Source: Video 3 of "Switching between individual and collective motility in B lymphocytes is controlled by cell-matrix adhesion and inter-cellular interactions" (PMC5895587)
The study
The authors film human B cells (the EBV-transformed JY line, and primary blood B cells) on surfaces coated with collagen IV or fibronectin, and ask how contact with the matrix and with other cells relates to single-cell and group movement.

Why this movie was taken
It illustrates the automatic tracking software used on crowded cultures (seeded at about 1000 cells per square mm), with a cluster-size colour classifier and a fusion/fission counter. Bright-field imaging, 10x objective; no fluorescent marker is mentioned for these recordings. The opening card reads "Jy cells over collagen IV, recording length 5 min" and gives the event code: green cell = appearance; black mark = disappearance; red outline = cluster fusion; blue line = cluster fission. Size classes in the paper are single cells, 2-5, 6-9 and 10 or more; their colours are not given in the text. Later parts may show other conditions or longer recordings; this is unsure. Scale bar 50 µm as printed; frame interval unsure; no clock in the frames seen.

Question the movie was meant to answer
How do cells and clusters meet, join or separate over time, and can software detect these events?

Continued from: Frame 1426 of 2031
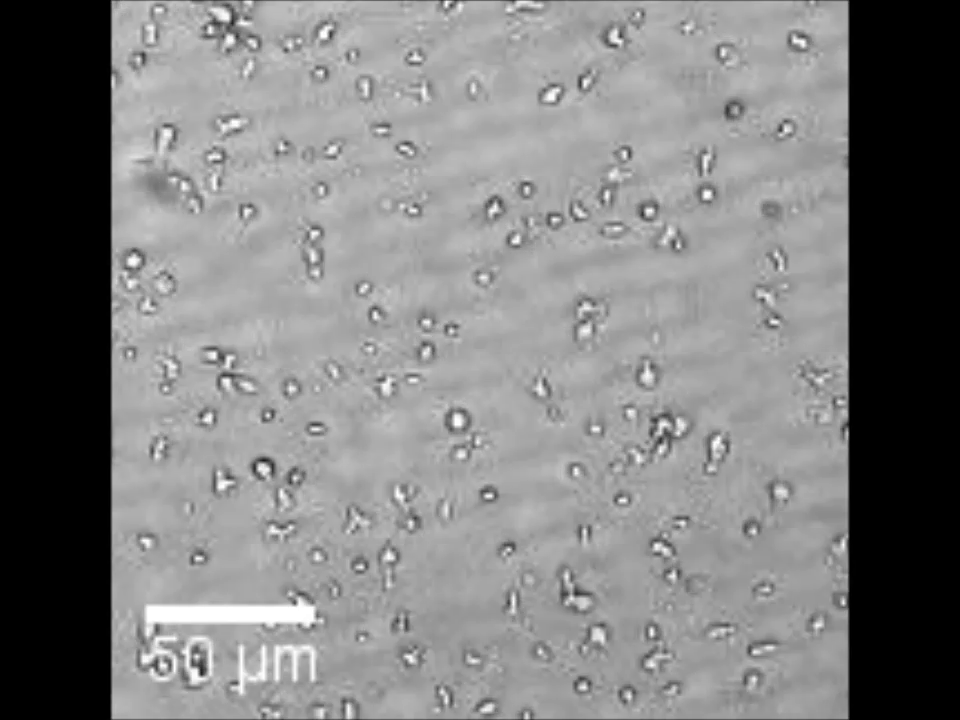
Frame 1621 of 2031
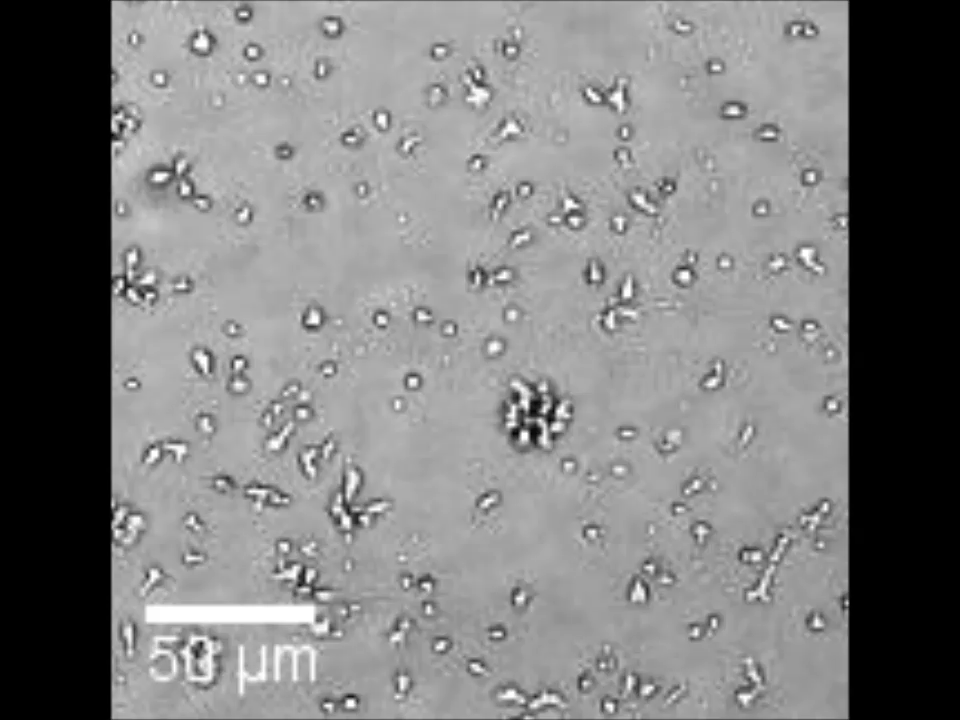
The primary B cells do aggregate on collagen IV. Loose groups appear right of centre and lower down early on, and the one right of centre persists throughout, gaining cells and perhaps absorbing a neighbouring group last seen beside it. It ends as a compact, rounded mass of at least 15 cells, about 20 µm across, as if adhesion, perhaps LFA-1 to ICAM-1, were pulling its ragged edge inward.

This cluster also travels as a unit. It wanders roughly 65 µm over the first part of the recording, stays near one place for some hours, then shifts about 50 µm in a new direction in little more than an hour if the 12 h are evenly sampled. The field itself does not move, and about four in ten single cells keep their positions during that last shift, including small round ones nearby. Coordinated crawling, or a few strongly pulling members dragging the rest, therefore seems likelier than a weakly attached ball carried by fluid, though flow is not excluded.

Elsewhere, joining is less stable. A loose gathering at the lower left separates into smaller groups, and many tapered or forked single cells remain, probably crawling between encounters.

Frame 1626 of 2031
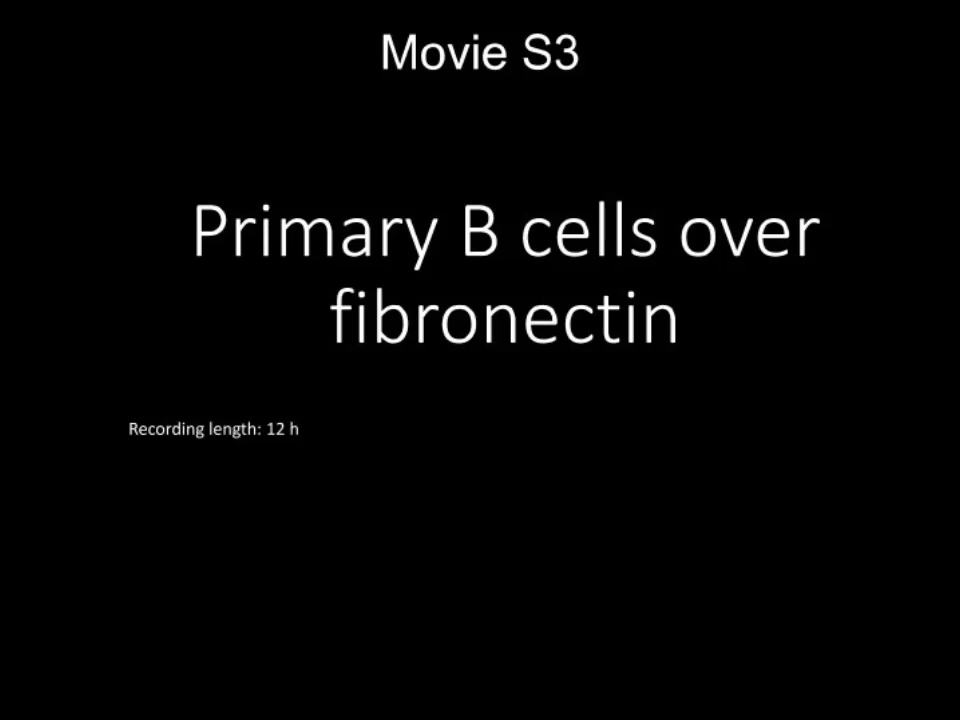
The primary B cells leave view with aggregation on collagen IV still partial: in the last frame a single compact mass sits among many single cells, pairs and loose groups. The next culture keeps the cell type and changes the matrix to fibronectin, again for 12 h. None of its cells are visible yet.

This completes a two-by-two comparison of cell type and matrix. In other work, blood B cells bind fibronectin largely through α4β1, whereas JY cells rely on α4β7, and integrin grip in resting lymphocytes depends on activation. Primary cells might therefore hold fibronectin differently from JY cells. If fibronectin traction pulls weak cell-cell bonds apart, as guessed for JY, these cells should form smaller, shorter-lived groups than on collagen IV. If they cluster equally well, cell-cell adhesion probably matters more than the matrix. Starting density and the activation or health of the cells could still account for a difference.

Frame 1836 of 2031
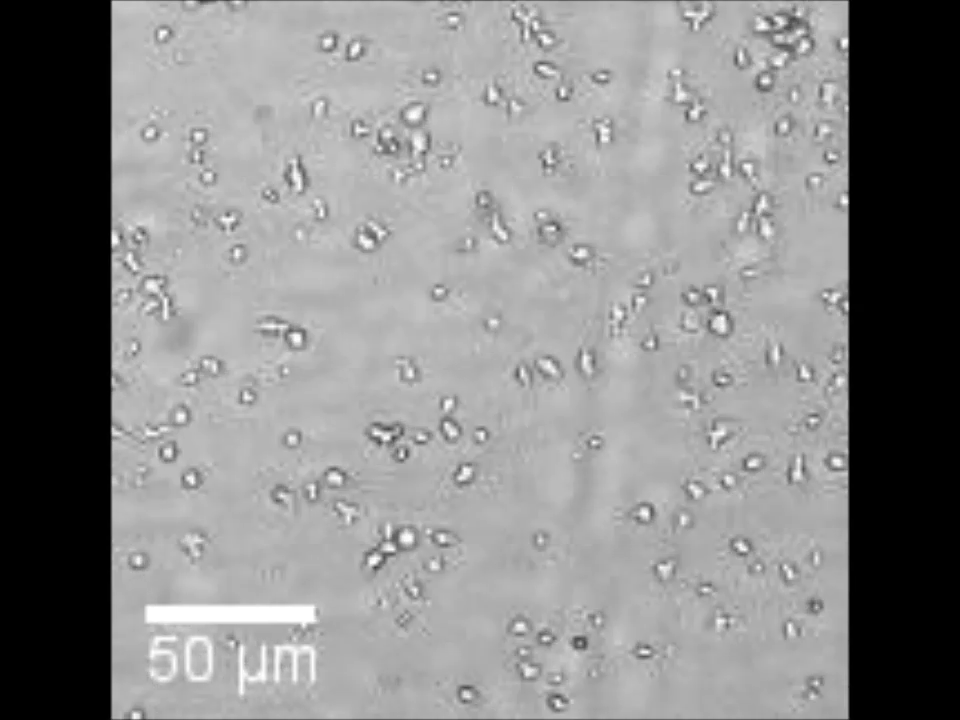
The primary B cells on fibronectin are mostly single or in pairs, but one ragged group of roughly ten cells already sits in the upper right, and smaller loose gatherings lie nearby and left of centre. Given how the collagen IV culture later aggregated, this scatter is not evidence of weak cell-cell adhesion. Density is similar to that culture, very roughly 150 bodies or some 3000 per square mm by the printed bar, so this primary-cell comparison is less confounded by crowding than the JY one.

The cells are mixed in their engagement with the matrix. Many are tapered or forked, and one near the left edge is drawn into a thin strand, probably through actin-driven protrusion or a stretched rear held by integrins, perhaps α4β1. Others are smooth and round, so probably loosely held. One tapered cell touches a round neighbour, though a still cannot show whether it is arriving or leaving. A few small dark bodies may be dying cells. Crawling and cluster lifetime cannot be judged yet.

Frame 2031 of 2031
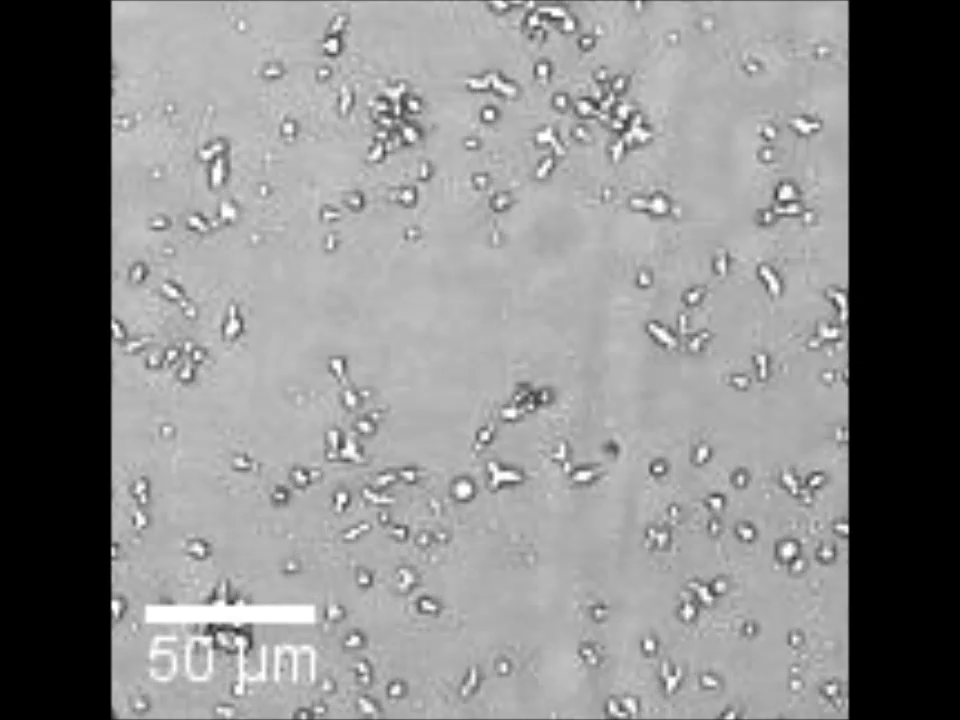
The primary B cells on fibronectin repeatedly gather and separate, and some groups become compact, so this matrix does not prevent firm aggregation. The ragged upper-right group thins to a few cells within about the first quarter of the recording, while loose gatherings spread across the lower left and later thin out. A larger cluster then forms below mid-field, takes in neighbours, sheds part of itself, tightens into a rounded mass, and moves to beside the scale bar. It travels roughly 100 µm in all, about 70 µm of it within an hour or so if the 12 h are evenly sampled, and loosens again at times on the way. The field does not shift with it, so collective crawling or dragging seems likelier than drift, though neither is shown directly.

A group above mid-field, by contrast, stays within a few micrometres of the same place for nearly the whole recording, alternately spreading and gathering. Its members may be anchored to fibronectin while their mutual contacts loosen and re-form. Tapered cells and brief strands linking neighbours suggest that traction, perhaps through α4β1, stretches contacts held by LFA-1 and ICAM-1. A further group beside it tightens and loosens again near the end.

The end state resembles the collagen IV culture in having a large travelling cluster, loose groups and many single cells. My prediction of smaller, briefer groups on fibronectin is therefore not clearly supported, though one field per condition cannot settle it.

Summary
Human B cells appear to balance crawling, grip on matrix and adhesion to one another. Probably, actin-driven protrusion and contraction bring cells together or pull them apart, while LFA-1 and ICAM-1 may hold neighbours; no molecule is visible here.

In the 5 min JY clip on collagen IV (frames 213-411), contacts formed and broke side by side: fusion and fission marks were about equally common and the number of separate groups stayed near 130, while many isolated cells hardly moved. Over 12 h on collagen IV (frames 621-811), JY cells went from singles, chains, small groups and one cluster of about 25 cells to several compact masses, two of them close together on the right, though some groups loosened on the way. Over 12 h on fibronectin (frames 1026-1216), sparser JY cells formed only small, loose groups, mostly temporary. Primary B cells, also filmed for 12 h, each time produced a large, at times compact cluster among loose groups and many single cells: on collagen IV by frame 1621 and on fibronectin before frame 2031. No clock is shown, so elapsed times assume evenly sampled recordings.

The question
Partly answered. B cells meet as singles, pairs, chains or whole groups; many contacts are brief, while some groups tighten and persist. The software marks fusions and fissions and can restore a group's number after contact (76), so it can flag such events. Yet labels climb to about 4,800 for some 130 outlines, a lone cell is marked as a fusion, and cell 138 is scored as gone while a faint body remains. Outline errors therefore inflate the counts, and no independent count tests accuracy. Frames 621-811 show net joining, 1026-1216 mostly temporary groups, and 1426-1621 and 1836-2031 mixed outcomes. Matrix effects remain unresolved: the JY cultures differ in density and starting clusters, and there is one field per condition.

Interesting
Large primary-cell clusters travel as units. On collagen IV one wanders about 65 µm, pauses, then moves about 50 µm in a new direction (by frame 1621) while many nearby single cells stay put; on fibronectin one covers roughly 100 µm (by frame 2031). Confidence is good that they move, moderate that they crawl or are dragged rather than drift. Tracer beads and actin or myosin inhibition would separate these.

A primary-cell group on fibronectin stays within a few micrometres of one place while spreading and gathering (frames 1836-2031). Anchored members, or a patch of denser matrix, may keep re-forming it. Confidence is high for the fixed position, low for the cause. Sparse cell labelling would show whether the same cells remain; patterned fibronectin and α4 integrin blockade would test the anchor.

JY cells form curved chains on collagen IV (frame 621). Rear-to-front contacts between crawling cells could align them, but so could chance or local matrix. Confidence is low. Labelling uropods and ICAM-1, and comparing chain frequency with simulated random contacts, would test this.

